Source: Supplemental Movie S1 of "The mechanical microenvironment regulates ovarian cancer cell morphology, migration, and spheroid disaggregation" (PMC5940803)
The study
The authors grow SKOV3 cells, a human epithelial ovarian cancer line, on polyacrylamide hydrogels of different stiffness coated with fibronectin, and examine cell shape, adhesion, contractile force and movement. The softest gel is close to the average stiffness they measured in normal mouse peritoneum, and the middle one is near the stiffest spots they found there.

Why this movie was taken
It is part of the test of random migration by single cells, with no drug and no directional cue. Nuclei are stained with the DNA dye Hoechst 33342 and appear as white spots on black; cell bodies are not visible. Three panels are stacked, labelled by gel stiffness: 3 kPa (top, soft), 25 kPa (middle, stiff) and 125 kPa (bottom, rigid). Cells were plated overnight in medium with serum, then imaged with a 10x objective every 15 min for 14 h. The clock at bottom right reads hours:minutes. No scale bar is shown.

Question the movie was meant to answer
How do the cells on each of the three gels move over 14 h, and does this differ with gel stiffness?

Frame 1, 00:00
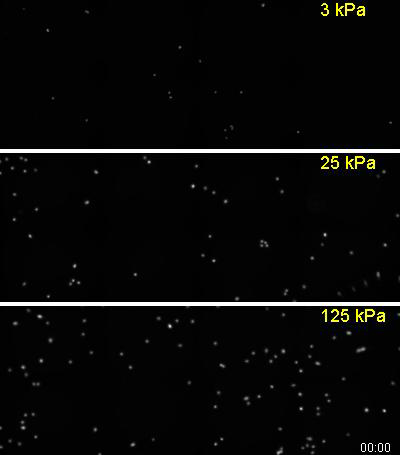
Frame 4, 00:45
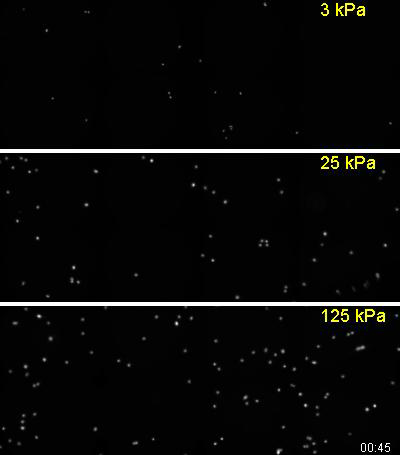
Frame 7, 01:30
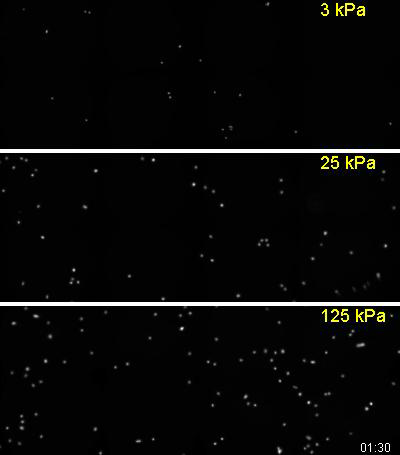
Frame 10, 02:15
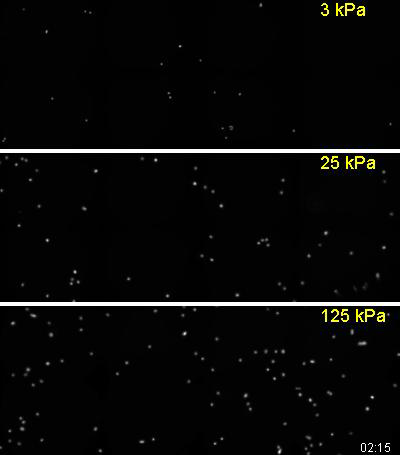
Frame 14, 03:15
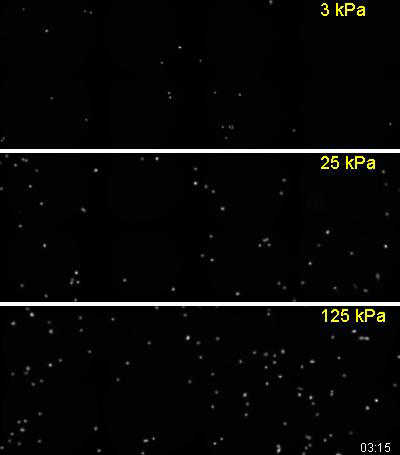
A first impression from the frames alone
The difference in crawling between gels fades with time: both stiffer gels slow toward similar activity. Seen: early on, many 125 kPa nuclei and fewer 25 kPa nuclei shift by a diameter or more. By the middle of the movie most nuclei on both gels hold their places, while soft-gel crawlers are mostly still throughout. Inference: one average over 14 h would mix an early phase that differs between gels with a late phase that hardly does. Maturing adhesions or contacts could stall cells on stiffer gels. Hoechst plus repeated illumination, or depletion of medium, could slow cells everywhere; the soft gel would show little drop because it starts low.

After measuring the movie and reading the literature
Crawling on stiff gels fades during the movie
In this one movie most ovarian cancer cells on the two stiffer gels slow down over 14 hours (56 of 64 and 34 of 41 tracked nuclei), so most of their lead over the soft gel comes from the first hours; the cause (biology, dye and light, or fresh medium just before filming) is untested.

No test of the cause can be run on this material: there is one field per gel, no dye-free or low-light control, and no second movie of the assay. A still of the related line SKOV3.ip1 (Fig 11E) shows no strong fade by eye. What follows is about one recording.

In it, crawling on the stiffer gels fades. Mean net displacement in two hours falls from 5.6 to 1.4 pixels on 125 kPa and from 3.3 to 1.3 on 25 kPa, and stays near 1 on the soft gel apart from one jumping spot. Compared with themselves, 56 of 64 nuclei slow on 125 kPa and 34 of 41 on 25 kPa, against 7 of 16 on 3 kPa. Of nuclei active at the start, only 5 of 42 and 5 of 20 are active at the end, so most switch off.

Tracking does not create this. A correlation that needs no linking shows it, backward linking repeats it, and stationary synthetic walkers give a ratio of 1.0 in the same paired test. Every quarter of both stiff-gel panels slows, and nuclei do not blur.

The first reader's wording needs narrowing. The early lead of 125 over 25 kPa is borderline (p 0.053), and its shrinkage is not significant by itself (CI 0.51-1.02). Nor is the soft-gel difference fully lost: at 10-12 h the 125 kPa gel still moves 1.8 times as far as the soft one (p 0.008). What shrinks clearly is the ratio of the stiffer gels to the soft gel, from 5.4 to 1.6 and from 3.2 to 1.5. Only 2 soft-gel nuclei moved early, so we cannot say that slowing is specific to stiffness.

Crowding is unlikely: nuclei never within 8 pixels of another slow in 22 of 23 and 23 of 25 cases. Cell bodies are unseen. Two ordinary causes fit the Methods: Hoechst with repeated fluorescence exposure, or decay of a response to washing and fresh serum just before filming. Light is known to lower motility with longer recording in PC3 cells, and Hoechst can suppress proliferation. Against dye, nuclear brightness does not predict slowing. Adhesion maturation is possible but unmeasured.

The paper reports whole-movie displacement only in the passages searched; its time-coloured Fig 5A lets the fade be seen without comment. Its conclusion that stiffness promotes migration stands; the size depends on when one looks. I rate this a caution about assay steadiness, to be settled by dye-free phase tracking with staggered re-feeding.

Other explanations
1. Adhesion maturation or spreading makes stiff-gel crawling transient, 20%. For: only gels that support crawling decline. Against: cells were plated overnight already; no adhesion or outline is visible; only 2 soft-gel nuclei moved early (both slowed), so stiffness specificity is not established.
2. Contacts or crowding, 5%. Tested and against: nuclei never detected within 8 px of another slow in 22 of 23 (125 kPa) and 23 of 25 (25 kPa) cases; never within 12 px, 8 of 9 and 11 of 13. Nearest-neighbour distance does not change steadily. A few 125 kPa nuclei gather into a row. Cell bodies are invisible, so contact by long processes is not excluded.
3. Depletion of medium, 5%: untested.
4. Tracking or imaging artefact, under 3%: excluded by paired, link-free, backward and synthetic tests.
5. Peculiar to this field or dish, about 7%: real here but not general; the Fig 11E still leans this way, and no replicate movie exists.

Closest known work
Nearest, PMC8718804 (opened): PC3 cell motility under blue light; at high intensity motility is lower over 12 and 24 h than over 6 h, at low intensity no significant change, at medium a slight rise. Same: motility lost with longer fluorescence imaging. Differs: blue light, GFP, no gels. Left as new: only that the fade is strong in SKOV3 on 25 and 125 kPa gels and so changes how large the stiffness effect looks.
PMC11468280 (opened): Hoechst from 57 nM suppresses proliferation; phototoxicity above 4x not excluded. Same dye; no migration data in the passages read.
PMC5507264 (opened): MDCK and B16F10 random migration filmed from 8 h after plating; no slowing reported in the passages read.
PMC5962532 (abstract only): SiR-Hoechst causes DNA damage responses and G2 arrest; no migration.
PMC5430127 (listing only): stiffness and lung fibroblast migration; not opened.
Searches found no paper reporting a stiffness ranking that shrinks within one recording; ten searches of titles and abstracts cannot rule it out.

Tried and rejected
Drift, defocus, bleaching, link-radius bias; attrition of fast cells (paired nuclei, backward linking, synthetic walkers); fast floaters driving averages (medians and slow half also fall); crowding; one region of the field driving it; brightness as dye load (null). Division counting from new tracks was too ambiguous to use. The first projection script failed, rerun in a check. Fig 11E colours could only be judged by eye. Scale in um not recovered.

